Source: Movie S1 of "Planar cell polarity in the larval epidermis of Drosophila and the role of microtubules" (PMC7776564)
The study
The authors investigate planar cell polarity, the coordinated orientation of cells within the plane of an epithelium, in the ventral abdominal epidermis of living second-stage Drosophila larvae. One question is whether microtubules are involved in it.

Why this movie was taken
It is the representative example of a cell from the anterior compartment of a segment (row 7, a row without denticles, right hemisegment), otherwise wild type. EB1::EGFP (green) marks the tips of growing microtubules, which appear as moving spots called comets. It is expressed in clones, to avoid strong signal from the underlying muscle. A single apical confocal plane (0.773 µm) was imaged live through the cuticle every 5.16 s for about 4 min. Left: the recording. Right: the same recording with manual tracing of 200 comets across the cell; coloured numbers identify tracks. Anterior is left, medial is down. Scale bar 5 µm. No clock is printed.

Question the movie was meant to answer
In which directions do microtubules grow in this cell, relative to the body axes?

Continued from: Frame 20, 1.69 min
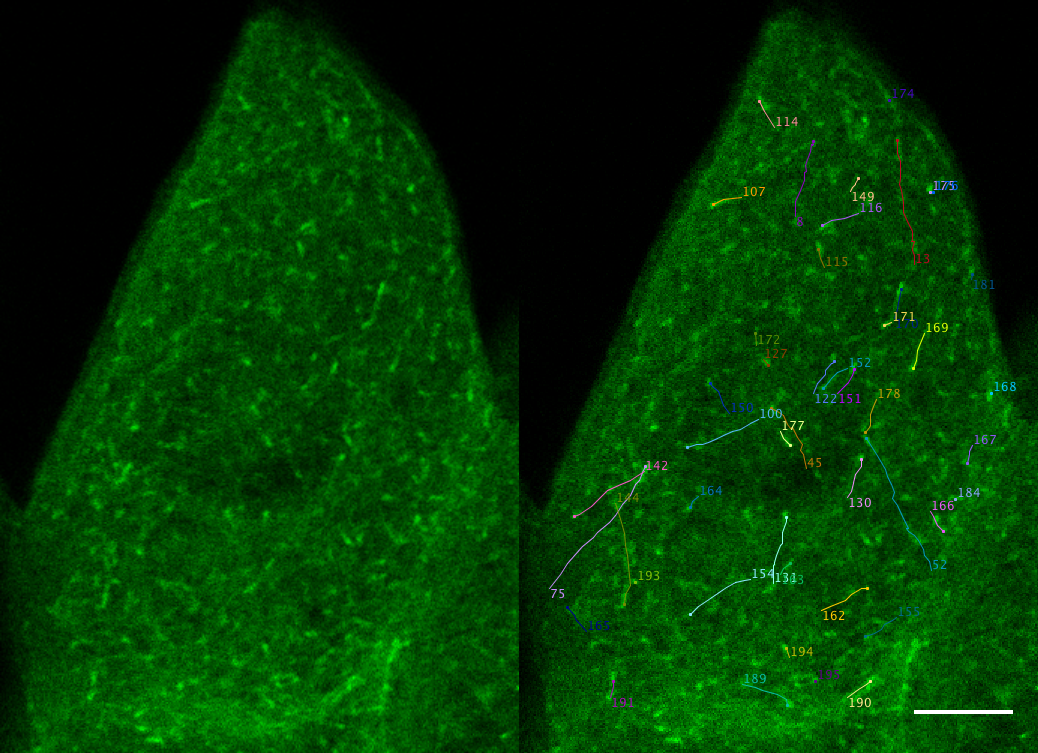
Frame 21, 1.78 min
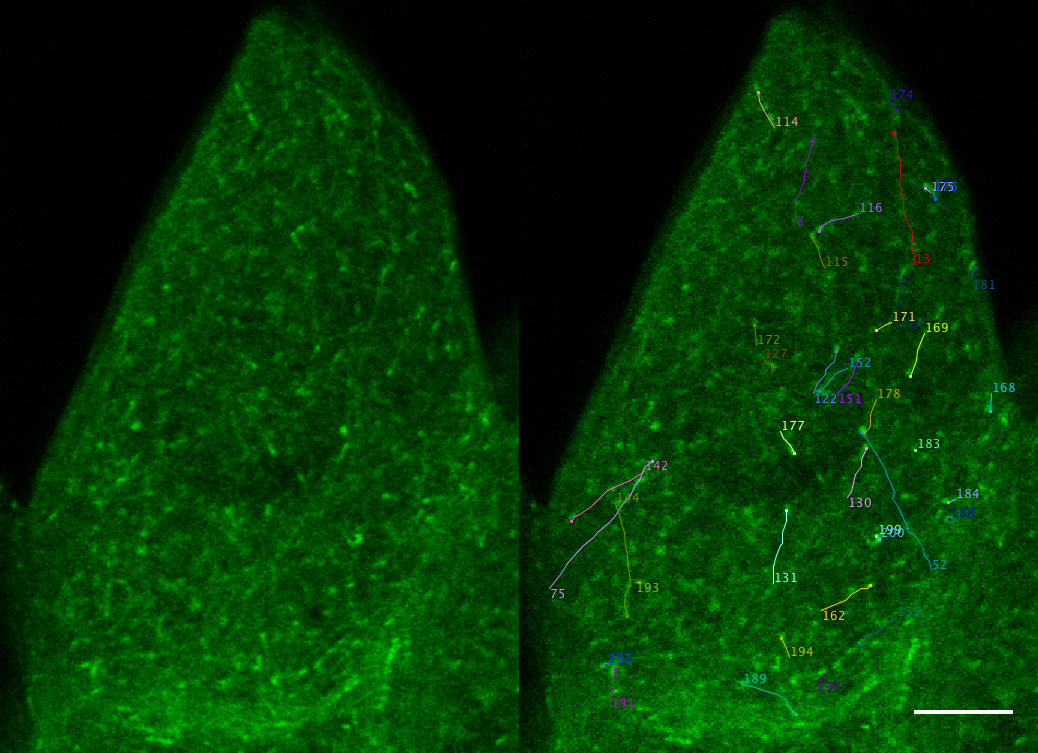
The two opposing plus ends at the cell centre have now come within about 0.2 µm of each other. Tip 52 adds about 0.4 µm while 178 hardly moves, and their comets are barely separable. Tip 178 may be stalling against 52 or pausing independently; one interval cannot tell. Nearer the lateral tip, 115 and 116 also converge, from about 1.2 to 0.5 µm apart, so antiparallel encounters recur in this array.

Tracks 175 and 176 separate, each about 0.3 to 0.4 µm from their common start, one laterally and anteriorly, the other medially. That fits two microtubules growing out from one nucleation site, but chance proximity remains possible.

Along the posterior border, 168 grows medially at about 0.18 µm/s while 181 grows laterally, again sharing an axis without a heading. Tips 13 and 114 grow at 0.08 to 0.09 µm/s, a little slower than before. Track 100 ends several microns short of the anterior border, so if this is catastrophe, it did not need contact with that border.

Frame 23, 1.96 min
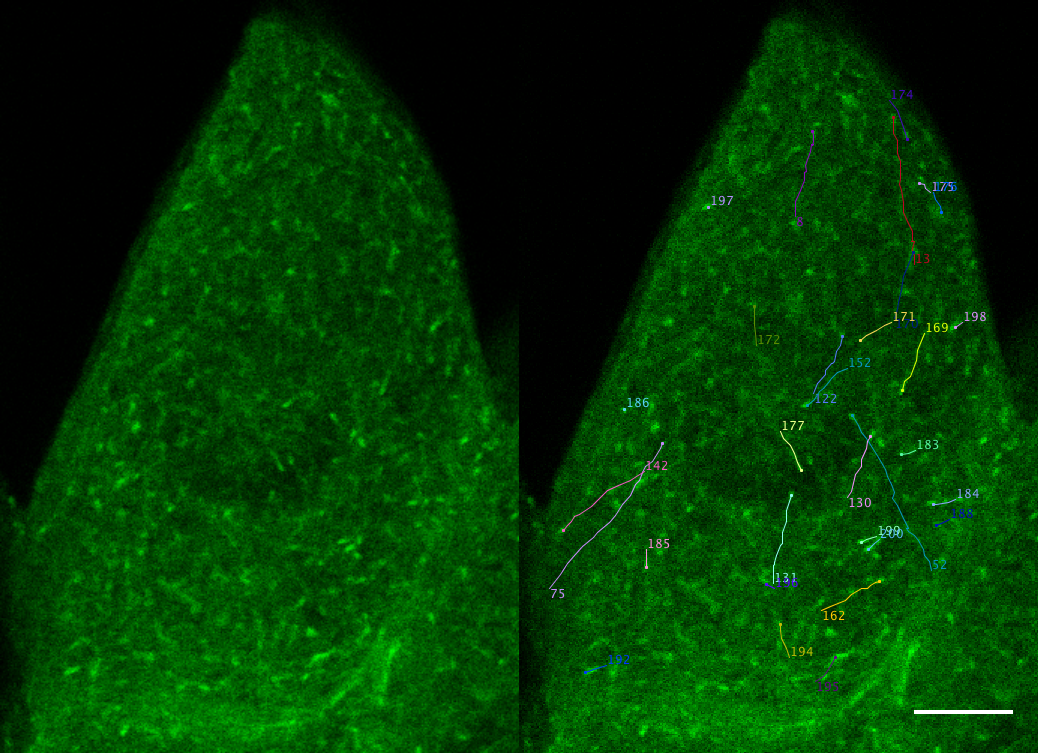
Opposing plus ends in the array now meet with different outcomes. At the centre, 52 grows another 1 µm laterally and anteriorly, past where it met 178, whose track ends. Contact evidently does not stop 52; 178 may have undergone catastrophe or merged optically with its comet. Tracks 115 and 116 both end after converging, with the same ambiguity. Near the lateral tip, however, 13 and 174 pass within about 0.5 µm while both keep growing, at roughly 0.08 and 0.15 µm/s, so close antiparallel passage need not end growth.

On the posterior side of the centre, 171, 183, 184, 188, 199 and 200 all grow anteriorly by about 0.7 to 1 µm. This local agreement is notable, but 162 heads posteriorly, and 131 and 177 grow toward each other, so the cell stays mixed.

Track 114 ends at the anterior border, possibly through cortically induced catastrophe, unlike 100, which ended far from it.

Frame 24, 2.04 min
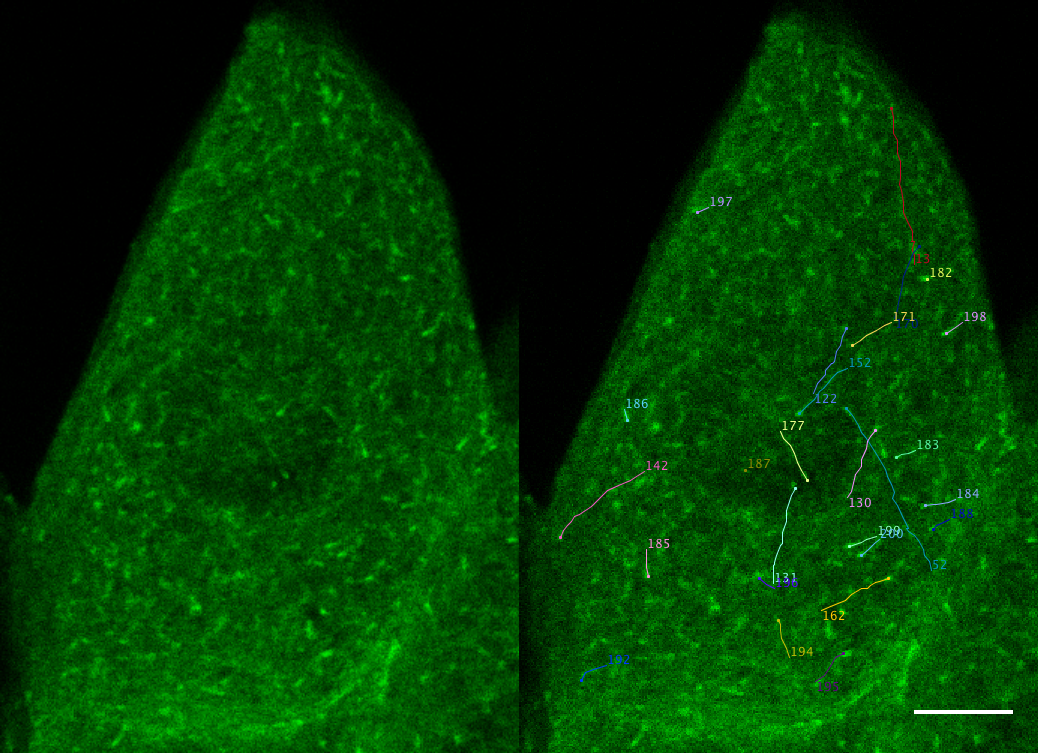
One plus end close to the anterior border is bending to run medially beside it, a hint that the guidance suggested along the posterior border also works on this side. Tip 142, which had been growing obliquely anteriorly, adds about 0.4 µm, mostly medially. Tip 192 also swings from anterior to medial over about 0.5 µm, but it is still some 2 µm or more from that border, so the existing network, or simple uncertainty in following the tip, could explain its turn. Two short turns are thin evidence.

Farther posterior, the local anterior agreement holds for another step: 171, 183, 184, 198, 199 and 200 advance about 0.3 to 0.65 µm, while 162 still opposes them. Tips 177 and 131 narrow their gap from about 1.4 to 0.75 µm, both still growing, and 170 crosses the path laid by 13 without stopping.

Tracks 8, 75, 169, 172, 174, 175 and 176 end. Losing 174 just after it passed 13 makes that pair weaker evidence for harmless antiparallel passage. Comets remain abundant laterally, so this is probably ordinary turnover or tips leaving the plane.

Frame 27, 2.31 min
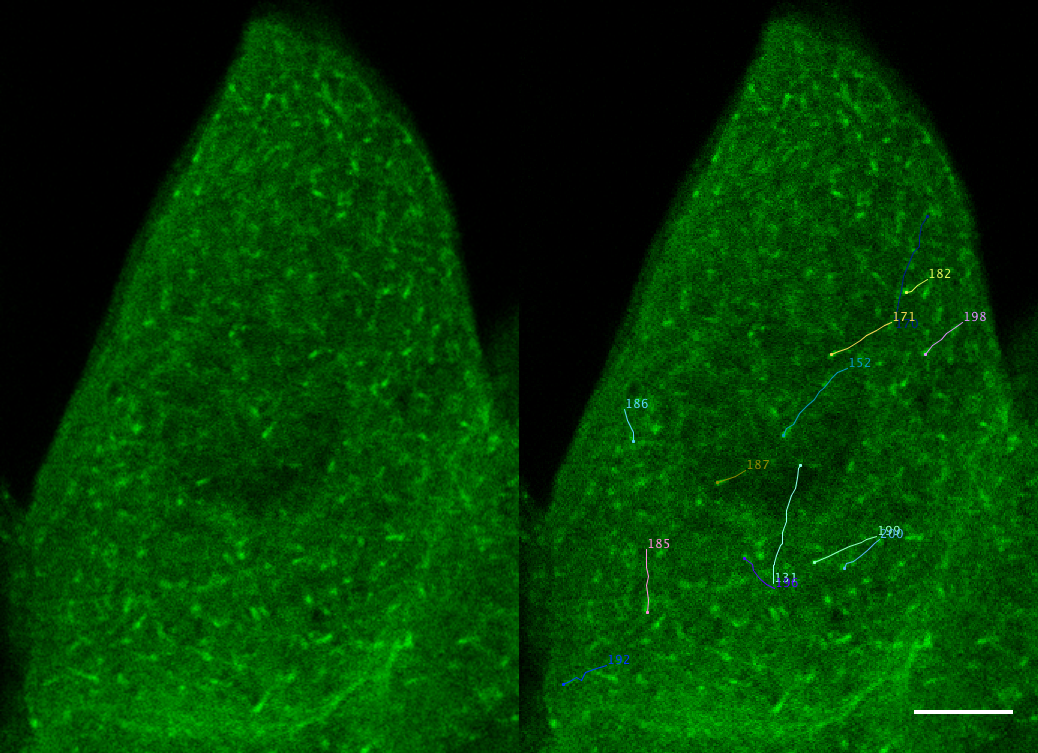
Plus ends of opposite heading pass at the cell centre without an immediate halt. Tips 131 (lateral) and 177 (medial) come abreast under a micron apart and keep growing. Then 131 reaches the path 177 had laid, slows sharply, and 177's track ends. The slowing could reflect steric contact or a coincidental pause. Near the posterior side, 170 adds about 1.6 µm laterally after crossing 13's path, while 13 ends.

Of the 13 remaining traced ends, seven now grow mainly anteriorly (171, 182, 187, 192, 198, 199, 200), the fastest, 199, at about 0.13 µm/s. The posterior-growing 162 has ended, but so few tracks cannot establish a bias. Others still run medially (185, 186) or laterally.

Tip 192 has resumed its anterior course, so its earlier turn was a kink rather than cortical deflection. Tip 142 did add a little more medially before ending.

No new tracks start, yet EB1 comets remain abundant: the 200-comet sample is running out, not microtubule growth.

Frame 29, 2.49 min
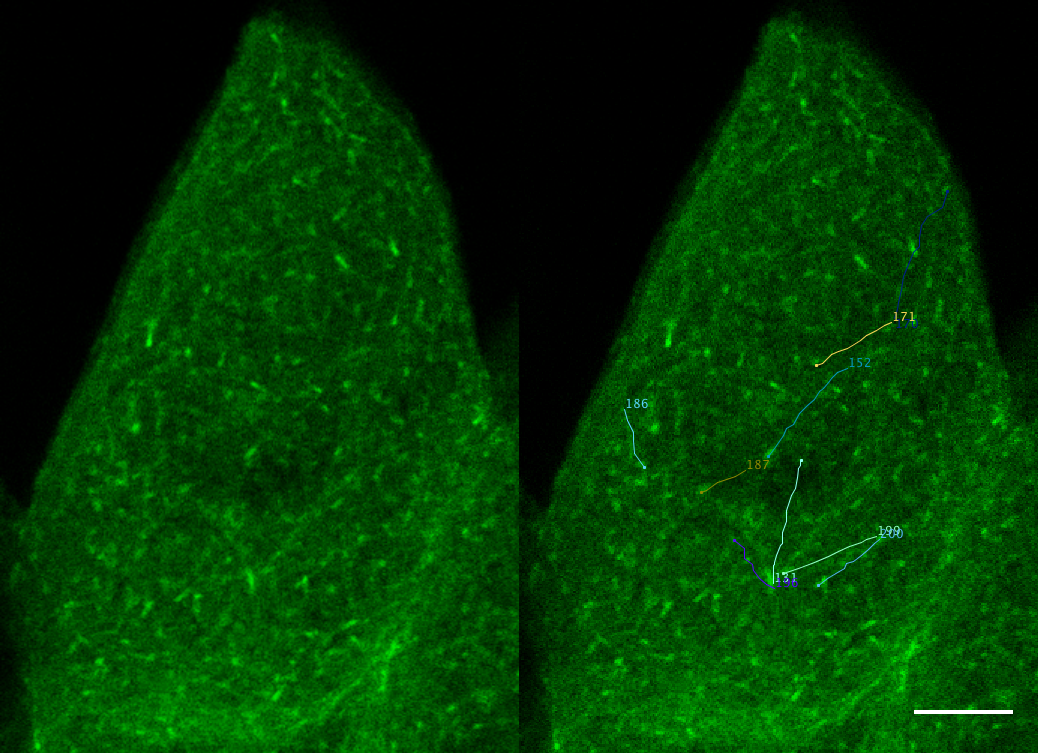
Cortical guidance gets its clearest support so far from plus end 170 at the posterior border. It first veers posteriorly for about 0.9 µm, then, about 1 µm from the cell edge, turns to grow laterally for a similar distance at about 0.17 µm/s. It does not slow as it turns, as expected if the stiff polymer is deflected rather than stalled, although the existing network could also be steering it. Most tips make an unusually long first step here, so that step probably spans about 10 s, and 170 veered at nearer 0.09 µm/s.

Elsewhere 199 and 200, which began almost together, keep growing anteriorly at about 0.1 µm/s on that timing, 171 and 187 follow at about 0.06, and 152 runs anteriorly and medially. Tip 186 heads medially and posteriorly, so the array stays mixed.

At the centre, 131 creeps only about 0.3 µm laterally and still carries EB1: its slowing outlasts 177's track and is not outright catastrophe. Tracks 182, 185, 192 and 198 have ended.

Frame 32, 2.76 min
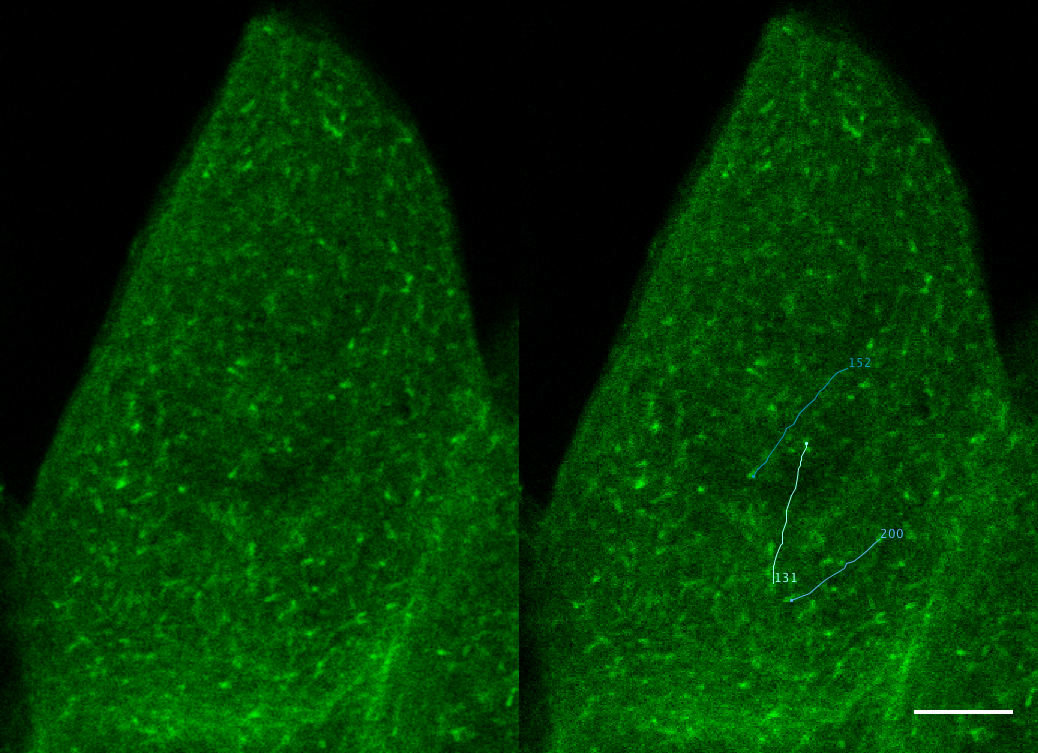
Microtubule growth remains active and mixed in heading at the cell centre. Over about 15 s, 152 adds roughly 1.3 µm anteriorly and medially while 131 gains about 0.9 µm laterally, their tips diverging after having been abreast under 2 µm apart. Farther medially, 200 continues anteriorly for about 1.6 µm, near 0.1 µm/s.

Tip 131 has recovered to about 0.06 µm/s on average, with uneven steps, so it was never permanently stalled. Because it stays slow long after passing 177's path, a brief steric collision alone explains its pace poorly; local variation in tubulin addition is also plausible.

At the posterior border, 170 slows to about 0.07 µm/s before its track ends close to the edge. The cortex may have induced catastrophe after first deflecting it, though loss from the plane would look the same.

Tracks 171, 186, 187 and 199 also end. Untraced comets persist across the cell, so the two anterior-going ends among the three remaining tracks say nothing about overall bias.

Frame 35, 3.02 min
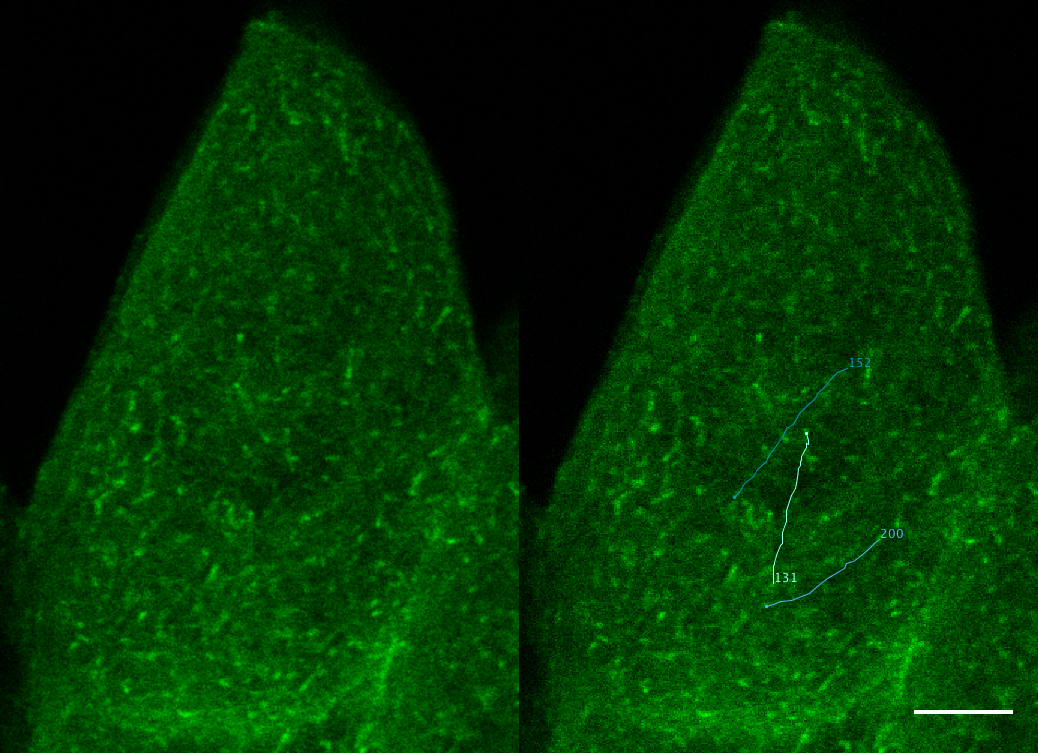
Growing ends at the cell centre speed up and slow down independently, which points to local control of growth rather than a cell-wide change in free tubulin. Tip 131 stands still for about 5 s, then recovers stepwise to roughly 0.07 µm/s laterally. Over the same 15 s, 152 slows from about 0.12 to 0.07 µm/s and 200 from about 0.11 to 0.07. Tilt out of the plane could contribute to any one of these changes.

Headings persist despite the uneven pace. Tip 152 has now run nearly 9 µm anteriorly and medially along an almost straight path, and 131 over 7 µm laterally. Microtubule 200 curves gently toward a more purely anterior course, perhaps bent by its surroundings. Individual microtubules can thus hold a course across much of the cell while the array as a whole stays mixed.

Tip 131 is now within about 1 µm of the path 152 laid down, so another encounter may follow. Untraced EB1 comets remain abundant.

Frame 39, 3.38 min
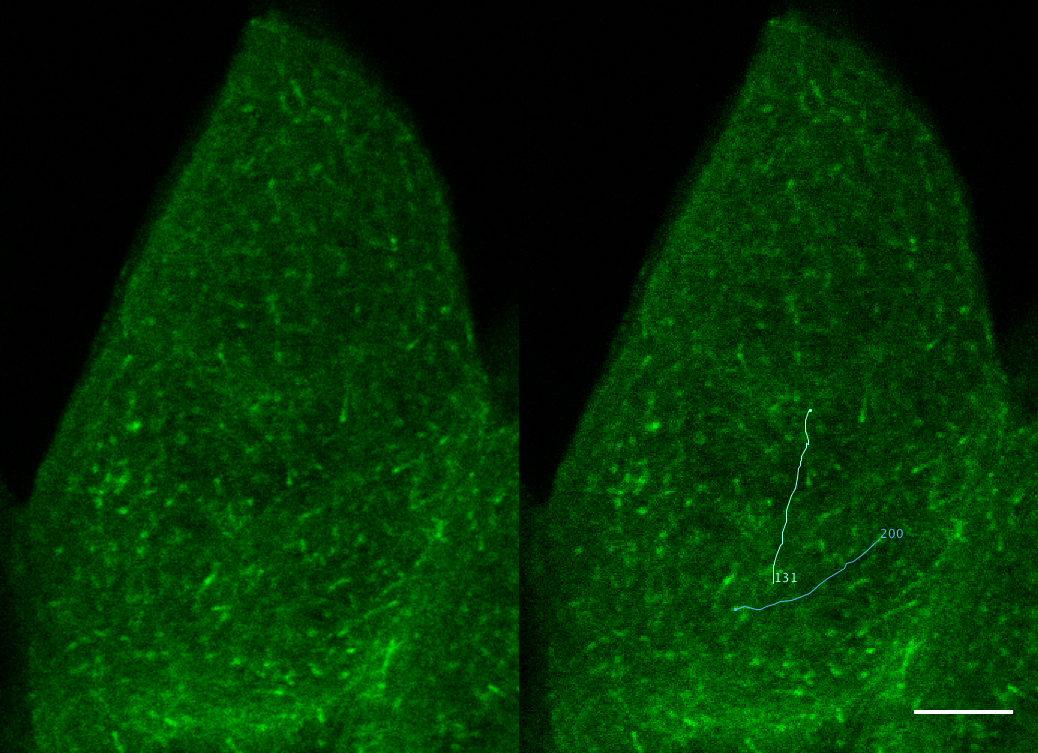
Microtubule 131 keeps growing in bursts, and its plus end now comes close to the path laid by 152. It barely moves for 5 s, adds about 0.5 µm in each of the next two steps, then almost stops again about 0.3 to 0.4 µm from that path, with a slight posterior turn. Contact with the older microtubule could be hindering or deflecting it. But EB1 leaves the lattice behind the tip unmarked, so 152 may no longer lie there, and 131 also paused while still about a micron away.

Tip 200 advances about 1.6 µm almost straight anteriorly. It is slowest (about 0.04 µm/s) during one of 131's faster steps and grows at about 0.09 µm/s as 131 stalls again, strengthening the case for local control of growth.

Track 152 ends about 9 µm short of the anterior border, so if this is catastrophe, border contact was not its trigger. Untraced comets persist across the cell.

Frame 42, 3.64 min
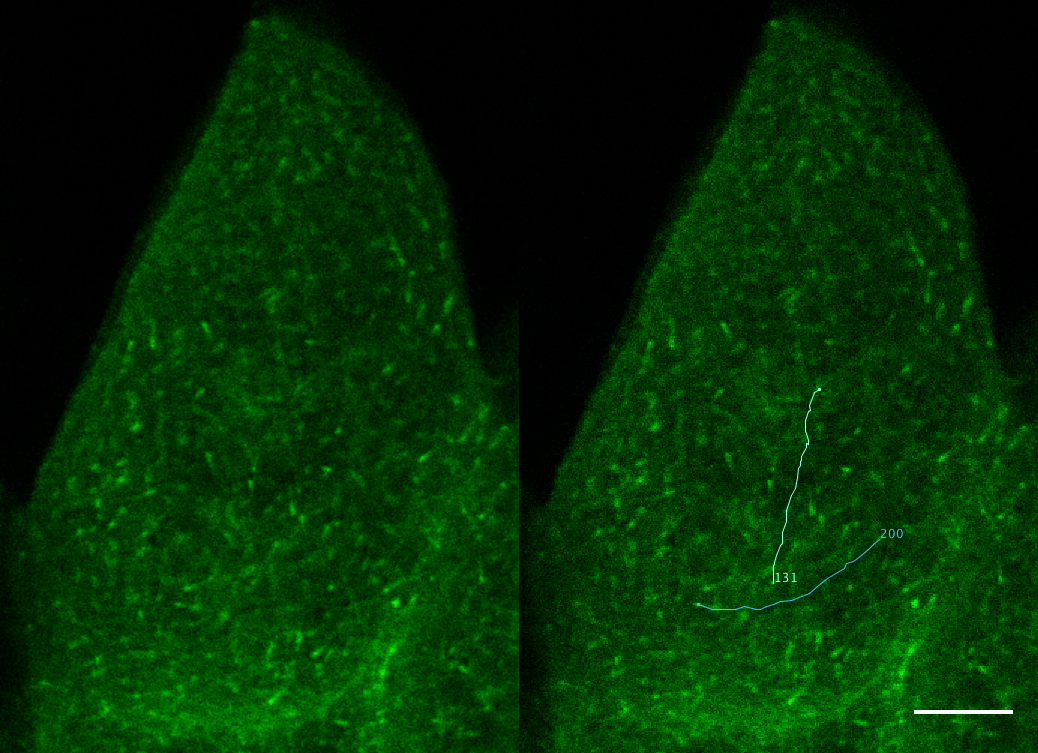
Microtubule 131 keeps growing past its last near-stall, so the path laid by 152 was no lasting barrier. After one slow step its plus end adds about 0.7 µm laterally in 5 s (0.14 µm/s), then slows to about 0.3 µm while veering more posteriorly. With 152's trace gone, I cannot tell whether 131 crossed that path or was deflected along it, roughly antiparallel, because the tip stays within about 0.3 µm of it throughout; slowing while turning would suit deflection, but similar pauses occurred in the open.

Tip 200 advances about 1.9 µm anteriorly and, like 131, steps slowly and then fast (0.08, then 0.15 µm/s). Only in the last step do they part, with 200 holding nearly 0.15 µm/s. This shared tempo slightly weakens my case for purely local control, though two tips could coincide by chance.

Over roughly 10 µm, 200 has curved from an anteromedial to a slightly anterolateral heading, so even a persistent microtubule is gradually redirected, probably by the surrounding network. Untraced comets remain abundant.

